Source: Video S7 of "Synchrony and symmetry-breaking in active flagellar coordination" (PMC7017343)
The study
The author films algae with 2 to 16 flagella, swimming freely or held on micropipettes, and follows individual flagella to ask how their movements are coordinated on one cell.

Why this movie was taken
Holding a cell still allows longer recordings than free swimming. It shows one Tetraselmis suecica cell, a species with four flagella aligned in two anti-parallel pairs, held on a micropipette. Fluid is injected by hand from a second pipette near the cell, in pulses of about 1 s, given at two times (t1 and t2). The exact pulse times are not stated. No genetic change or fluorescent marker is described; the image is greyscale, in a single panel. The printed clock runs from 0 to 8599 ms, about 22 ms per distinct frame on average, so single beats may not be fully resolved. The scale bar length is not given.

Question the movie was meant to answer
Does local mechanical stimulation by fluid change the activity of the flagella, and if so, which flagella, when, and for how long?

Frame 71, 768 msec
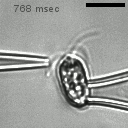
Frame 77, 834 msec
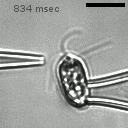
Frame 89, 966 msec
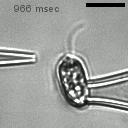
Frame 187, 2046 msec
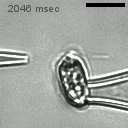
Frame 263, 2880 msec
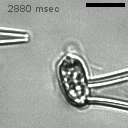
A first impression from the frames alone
One cell runs two flagella for over 3 s while the other two stay parked. Seen: from about 0.65 s two flagella change shape over the far shoulder in every later view. The injector-facing strands settle back on their flank and show no stroke until about 4.29 s. Known: all four flagella share one anterior pit and one connected basal-body set in this kind of alga, so a freely spreading voltage or calcium signal would be expected to reach all of them. Inference: activation is gated per flagellum or per group, and basal coupling and the neighbours' flow were not enough to recruit the quiet pair. Basal-body age, a local calcium threshold or different loading could set the gate. This looks like a stable partial gait and not a failed start.

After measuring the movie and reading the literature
Two flagella beat while two stay folded
In one held four-flagella alga, a first puff of fluid started only two flagella, and the other two stayed folded against the cell for about four seconds until a second puff, exactly as the source paper reports and plots.

What cannot be tested here comes first: the film has one cell, one two-flagella episode and two pulses, with no calcium signal, no basal-body markers and no swap of the stimulated side. The cause of the selectivity is therefore untested.

Tetraselmis suecica carries four flagella in two anti-parallel pairs. The first reader reported that two started and two stayed parked. That is right. The two flagella away from the injector start together between frames 59 and 61. Activity above the apex and on the right stays high, while the injector-side flank stays near, though slightly above, its resting level. A residual counter flags that flank in 11 of 139 frames during the one-pair period and in 150 of 172 frames once all four beat. Of the 11, four are a passing bead, three follow it, three are weak and unexplained, and one, frame 245, is a real brief movement of the folded strand while the injector was being moved. 'No stroke' should read 'no sustained stroke'.

The end point needs correcting. At about 4.3 s the folded pair leaves the flank, with the injector close by; whether it is drawn or active is unclear until about 4.73 s, when left-side strokes are plain. Figure 4e places the start of f2 and f4 at about 4.74 s. The scored state lasted about 4.1 s.

The glass tip reaches the near pair at frames 53-71 and then stays away for about three seconds while the pair remains folded, so continuous restraint is rejected. Sampling near one beat per frame could freeze a beat, but later left beating is visible at the same rate and the authors' raster is blank for this pair. A partial-activation state is the best explanation for this episode.

It is not new. The source paper states that the first pulse 'induced beating in f1,3 only' and that 'this biflagellate state continued until the second pulse', plots it in figure 4b, shows a free-swimming 2-of-4 case in figure 3b, and proposes basal-body age and differential signalling.

A small lead remains: the quiet pair is the one the injector reached. It holds for 1 of 2 pulses only. In the published raster the same pair stops first in 3 of 3 completed bouts, yet starts with the others at 2 of 2 spontaneous shocks, which suggests a lasting pair difference in this cell and not a touch effect.

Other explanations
1. Glass or suction keeps the pair down: about 5% for the whole silence. For: the tip touches or overlaps the pair at frames 53-71 and strands bend towards it; strands again reach to the tip at 399-423. Against: about 3 s of silence with the tip away. Contact may still explain why the near pair failed to start at the first pulse; not excluded.

2. Mucus or adhesion: about 3%. Against: the pair moves off the flank around frames 49-77 and returns, and moves for one frame at 245. This motion was under the injector's influence, so weak adhesion is not fully excluded.

3. Stroboscopic freezing: about 2%. Kept frames are 22 ms apart, about one beat (roughly 11-12 beats in about 0.25 s in figure 4f). Against: left beating is visible at the same sampling after frame 431, and the source-rate raster is blank. I could not test source-rate frames.

4. Delayed start rather than a gait: about 2%, not fully separable from one episode.

5. Splice or display artefact: not supported; no repeated kept frames, body shift at most 1.2 px over frames 95-371.

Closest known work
PMC7017343 (opened): nearest and the source; same cell, same event, same candidate mechanisms. Nothing of the main finding is left as new. PMC7616082 (opened, passages): P. octopus; touching one flagellum can trigger a shock, all eight start together, and runs end by sequential deactivation of subsets. Same: mechanosensitivity and subset deactivation. Different: all-or-none start, other species. Seen as abstracts only, not tests: PMC11098555 (younger flagellum sets the Chlamydomonas beat), PMC3973360 (cis/trans differences in held Chlamydomonas), PMC7616081 (recovery of beating after hydrodynamic forcing).

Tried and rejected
Hidden strokes in the folded pair (kymographs, residual counter): one strand movement at 245, a bead with trailing changes, and three weak unexplained frames. Body jump as cause of 245: rejected. Continuous glass restraint: rejected by tip position. Automatic cell-centred montage of SV1: unreadable, replaced by full frames. My earlier statement that SV6 shows sequential stopping rested on the paper's figure 4d, not on scored frames, and is withdrawn as a movie result.

